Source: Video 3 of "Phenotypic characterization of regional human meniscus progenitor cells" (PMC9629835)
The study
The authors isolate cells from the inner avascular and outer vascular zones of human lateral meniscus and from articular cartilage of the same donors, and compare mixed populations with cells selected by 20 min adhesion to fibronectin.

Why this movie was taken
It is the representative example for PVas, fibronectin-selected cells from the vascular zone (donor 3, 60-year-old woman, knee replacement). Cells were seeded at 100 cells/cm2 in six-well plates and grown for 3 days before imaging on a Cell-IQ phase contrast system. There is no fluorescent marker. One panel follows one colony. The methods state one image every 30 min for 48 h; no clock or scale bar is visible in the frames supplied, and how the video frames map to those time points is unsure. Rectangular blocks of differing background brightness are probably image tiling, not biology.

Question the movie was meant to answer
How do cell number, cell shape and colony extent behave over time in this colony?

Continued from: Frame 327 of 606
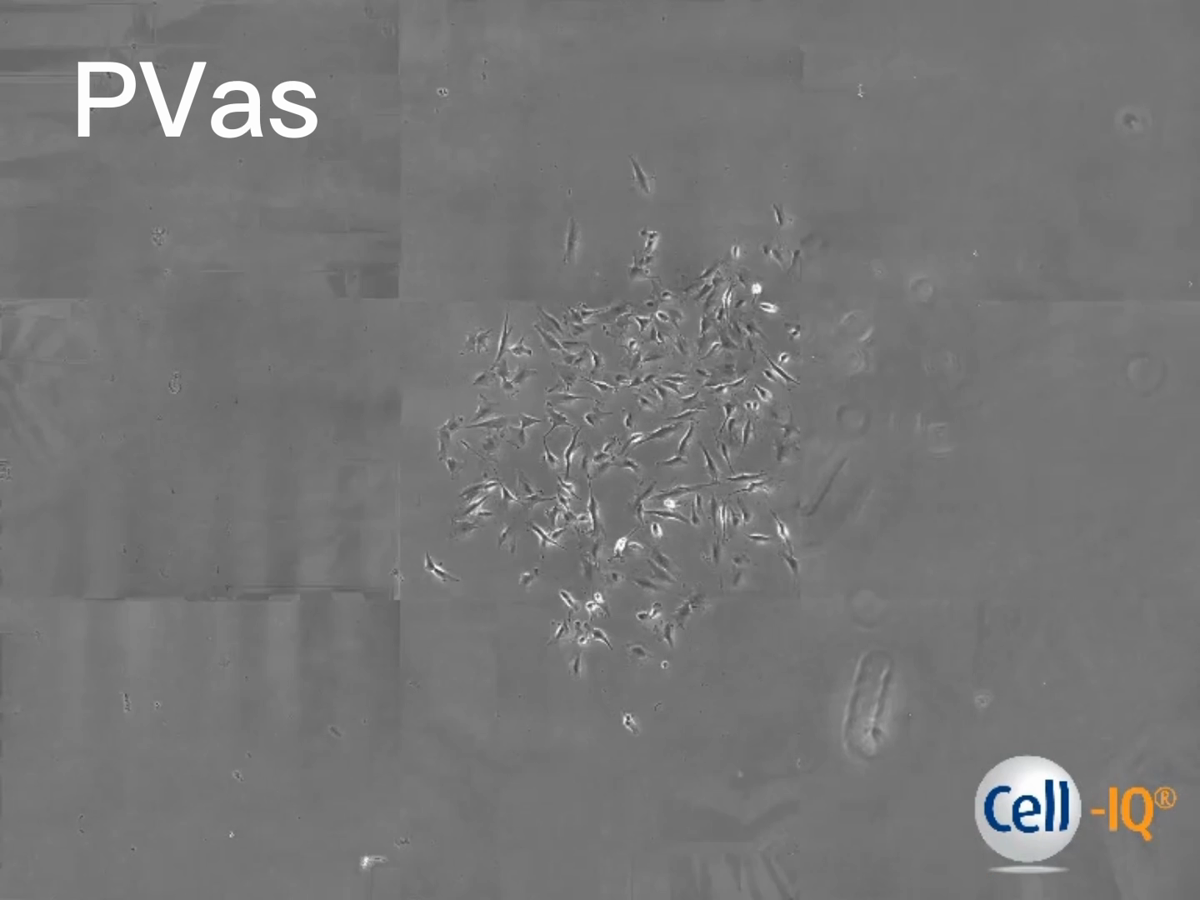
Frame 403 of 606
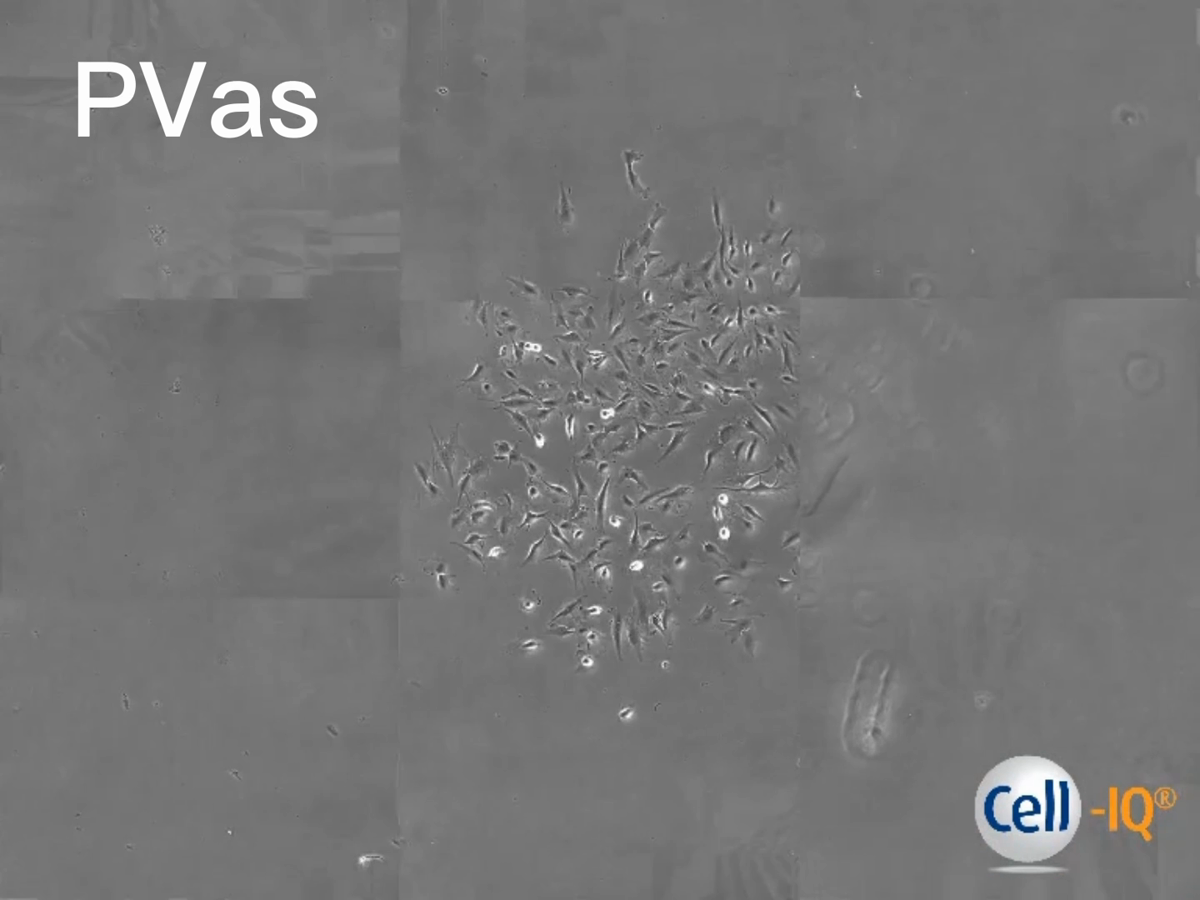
The colony is dividing more intensely, and division reaches its pioneers as well as its interior. Round cells become numerous through the lower half and then across the upper interior, where tight doublets are probably separating sisters; another doublet later appears near the upper-left edge. Most earlier round cells have given way to attached ones, favouring mitosis over death, and cell number probably exceeds 200. Not every round cell is mitotic, however: one refractile body in the lower centre stays compact for more than 60 frames, against a handful for most, so it is probably weakly attached.

The scout beyond the upper margin rounds up for a few frames, turns into two adjoining bodies and respreads as a long form with two dark cell bodies end to end. It very probably divided, its daughters still joined, and the form that looks bent at the end is this pair. Proliferation therefore does not require close neighbours. The lower scout spreads and becomes compact again with little displacement.

Extent increases slightly more slowly than number: the left edge creeps outward and spindles fill the upper margin, while the lower cells now largely join the main group. Cells stop abruptly at the poorly focused tile, so the right-hand limit is an imaging cutoff. Gaps and mixed orientations persist, suggesting that crowding is not yet halting proliferation.

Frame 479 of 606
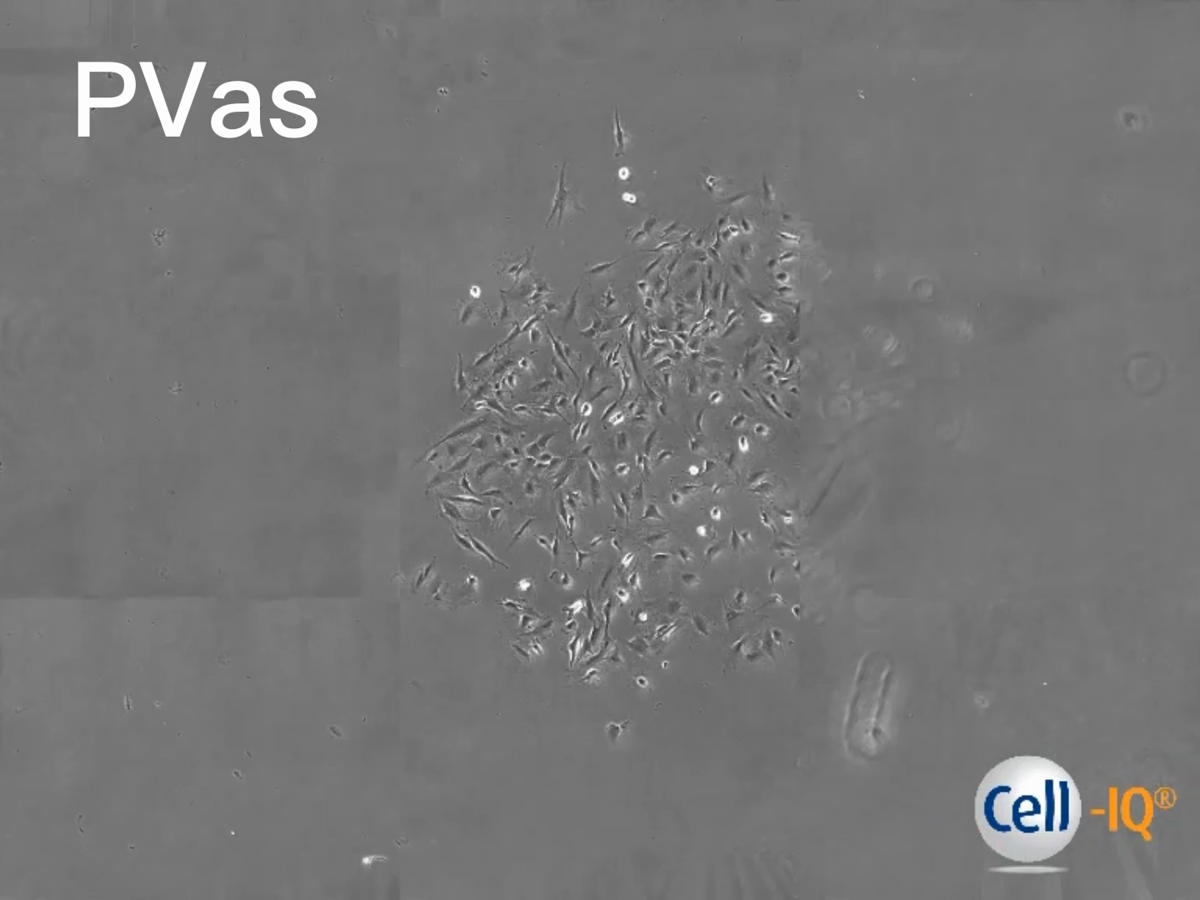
The colony keeps adding cells slightly faster than it gains ground, and its pioneers are dividing too. The two bodies left by the leading upper scout's division pull apart into separate cells, a leader that advances and a follower close behind it; late in the interval the follower detaches from the leader and rounds up. The sisters of one division thus do different things, one crawling outward while the other probably enters mitosis. The tight doublet below them has another origin: a spindle that advanced from the upper margin rounds up, stays refractile for some time and then pairs, probably sisters completing division. A second scout stays spread with little displacement. Rounding also recurs on the left edge and through the lower group, where attached cells usually replace the round ones. Cell number probably nears 250, with no obvious loss.

The upper tip advances, but the left limit barely shifts, so density rises a little. Left-flank cells become longer and form short, roughly parallel runs along the margin, probably through contact guidance, while the interior keeps mixed orientations. The lower scout spreads several processes without clear travel. Blurred, changing rounded forms across the right-hand seam suggest that the colony continues there out of focus, so its number and extent are underestimated.

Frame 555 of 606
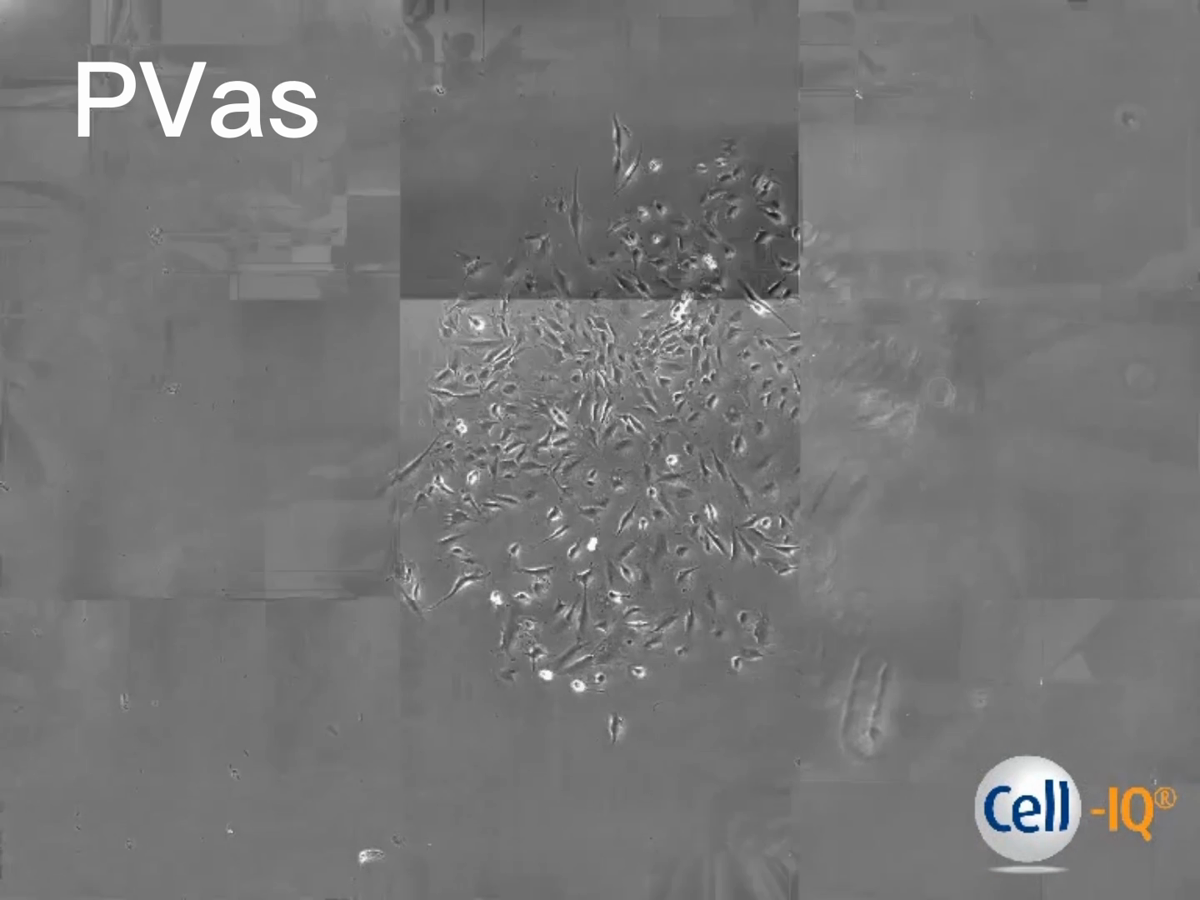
The colony keeps proliferating while its cells spread themselves more evenly, so new daughters fill gaps as the margins creep outward. Below the leading upper scout, the doublet and then the round follower give way to attached cells, which supports completed division of both. The leader itself then draws in its processes, stays compact and intermittently refractile for some 30 frames, and respreads as a spindle. No additional cell can be counted beside it, so this is more likely a temporary loss of adhesion than a completed division; interphase cells can also round when adhesion partly fails (PMC10165398). A second tight doublet appears beside the other upper scout while that spindle persists, so the dividing cell is a neighbour rather than the scout itself. Rounding continues throughout the interior and ends with several round cells along the lower edge, still unresolved. Cell number probably approaches 300, with no obvious loss.

The upper right fills with cells, and left-flank spindles now reach or cross the tile seam; the lower margin and lower scout barely move. Many cells look shorter, and the parallel runs on the left have largely broken up, so that alignment was temporary, probably because division and continued crawling keep reshuffling neighbours. Some substrate remains open between cells, so the colony is still not confluent.

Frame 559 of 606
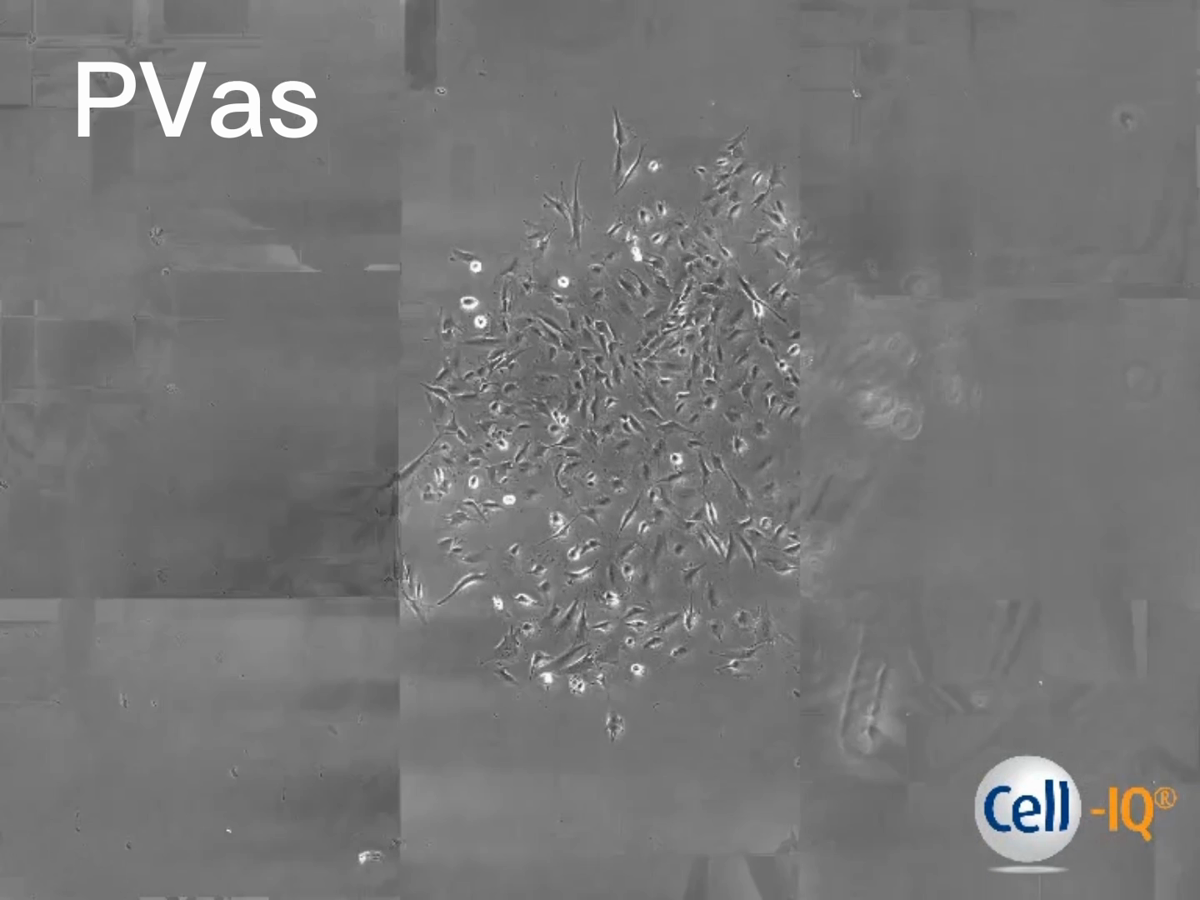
Division continues with almost no change in territory, and mitosis is now prominent at the colony's upper-left margin. One cell there stays round throughout while two others appear beside it. One of these takes the place of a spread marginal cell, whose neighbour keeps its processes. Open substrate therefore does not commit edge cells to crawling alone: they probably loosen their adhesions and divide there.

Elsewhere, division runs further. Near the upper interior, a round cell becomes a tight doublet, probably sisters at cytokinesis, while the bright doublet in the lower centre gives way to two attached cells at the same spot, probably daughters respreading. One of the unresolved round cells on the lower edge becomes an irregular cluster of small bodies; respreading daughters are likely, but blebbing or death remains possible. Its neighbour on that edge stays refractile.

The leading upper scout moves little, and the lower scout puts out short processes without travelling. Number probably rises slightly; the interval is too short for a reliable count.

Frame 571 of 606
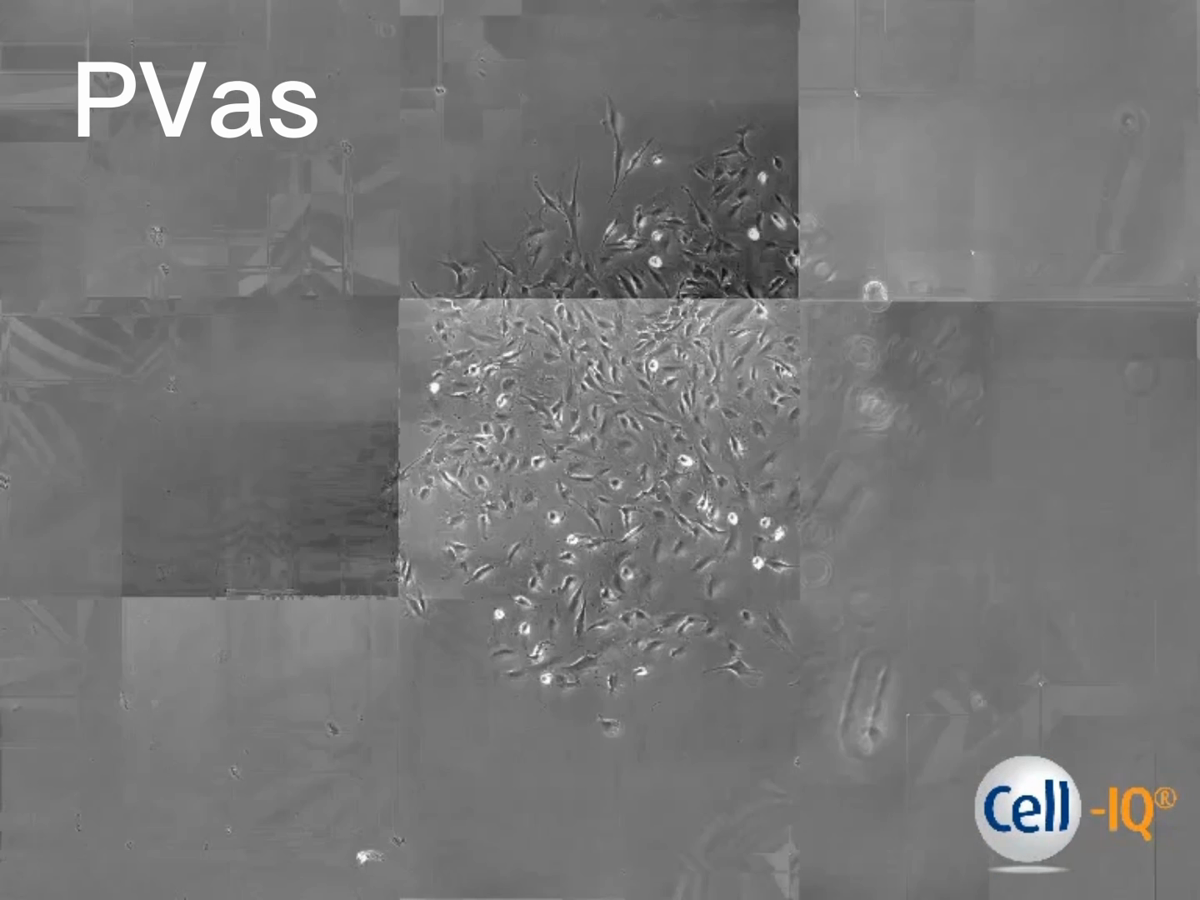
The colony carries through the divisions started at its upper-left margin, and mitosis then moves along the edge. Two of the three round cells there become tight doublets, the third loses its refractile form, and flattened cells with processes soon replace them all. This strongly supports cytokinesis followed by respreading, as cortical tension relaxes and adhesions re-form. Two cells farther down the left margin then round up one after the other; the first flattens again while the second is still round. Near the upper interior, the doublet also gives way to attached cells.

Not every round cell cycles this quickly. One in the right-centre stays refractile throughout and has done so for well over 100 frames, drifting without dividing, whereas most roundings last only a few frames. Slow mitosis is therefore unlikely; weak attachment or decline is the better guess. The lower-edge cell whose neighbour broke into a cluster also remains refractile, while the cluster itself flattens, which favours respreading over death there. New round cells gather toward the lower right and lower-left margin.

The lower scout draws in its processes without travelling, and the outline barely changes. Cell number therefore probably rises, mainly increasing density.

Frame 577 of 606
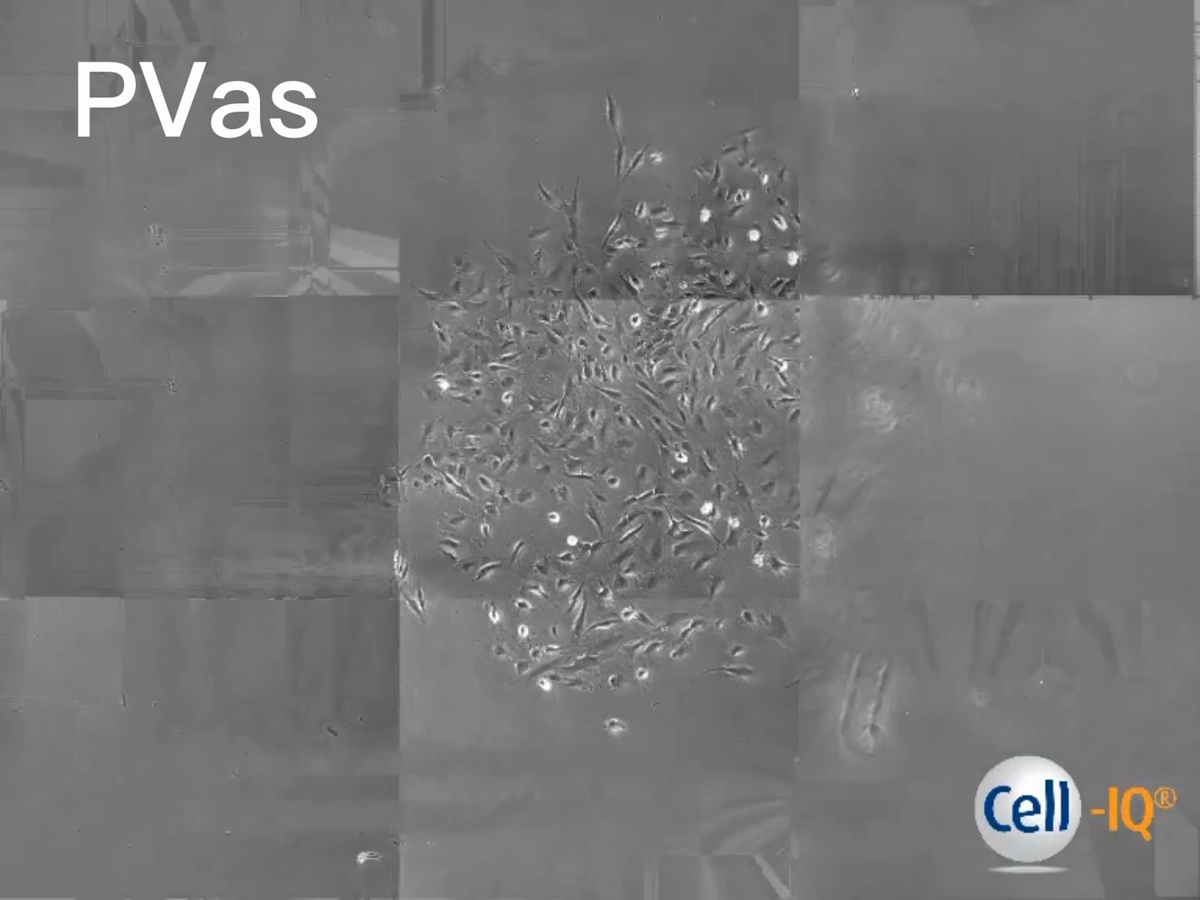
The colony keeps dividing in scattered bursts, and mitosis now also gathers in its upper right. One cell there rounds up, stays compact and then becomes a doublet, while another rounds nearby and a third does so at the tile seam. An adjacent round cell stays unchanged, so neighbours do not progress in step.

Toward the lower right, a cell already round is joined by a newly rounded neighbour, and both become tight, paired bodies, probably sisters at cytokinesis. A round cell in the upper centre elongates and then loses its refractile form, consistent with mitotic exit, though its daughters cannot be separated from surrounding cells.

The long-refractile cells in the right-centre and on the lower edge persist unchanged, which again fits weak adhesion or decline better than mitosis. The upper-left spindles shorten and a branched cell at the lower-right margin narrows into a spindle, probably as processes retract, yet neither scout travels. The outline holds, so any gain in number again raises density.

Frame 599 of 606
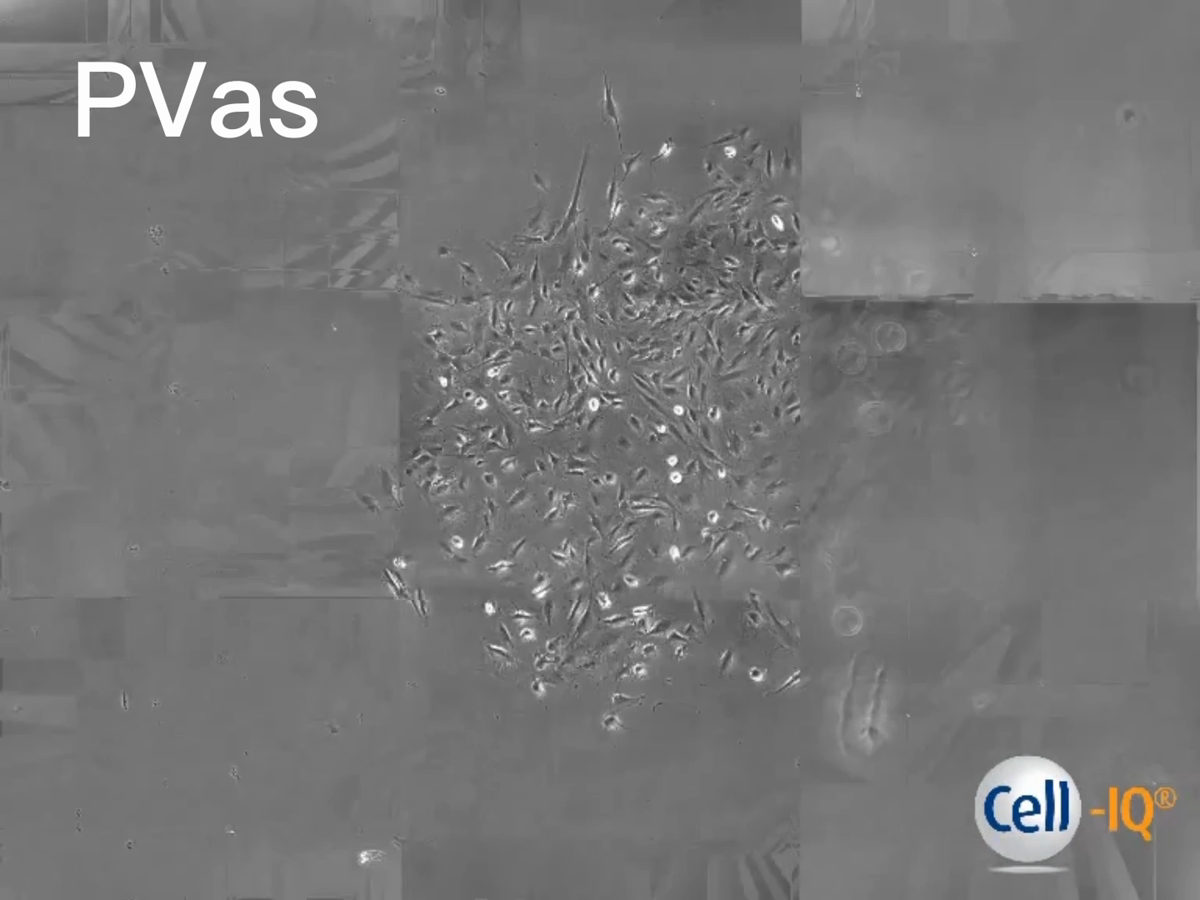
The colony completes its upper-right burst of division while new mitoses arise elsewhere. The round cells there mostly give way to a denser crowd of attached cells, as expected when daughters respread; one refractile cell near the seam, already there at the start, becomes brighter and persists. The paired bodies toward the lower right also lose their refractile form, supporting completed cytokinesis. Meanwhile, new round cells scatter across the centre and lower margin. The interval ends with two round cells close together in the right-centre, but they are not sisters: the upper is the long-refractile cell followed above, and the lower is a different cell that rounded up from an attached form beside it. Cell number probably exceeds 300, without obvious loss.

The margin also moves slightly. The leading upper scout shifts outward, the second upper scout draws into a very long spindle, and left-flank cells extend farther across the seam. A cell now lies beside the lower scout; it crawled out from the colony's lower edge, so it is a follower and not the scout's daughter. Beyond the right-hand seam, defocused rings come and go, probably cells rounding and respreading, so division likely continues there too. Territory still grows slightly more slowly than number.

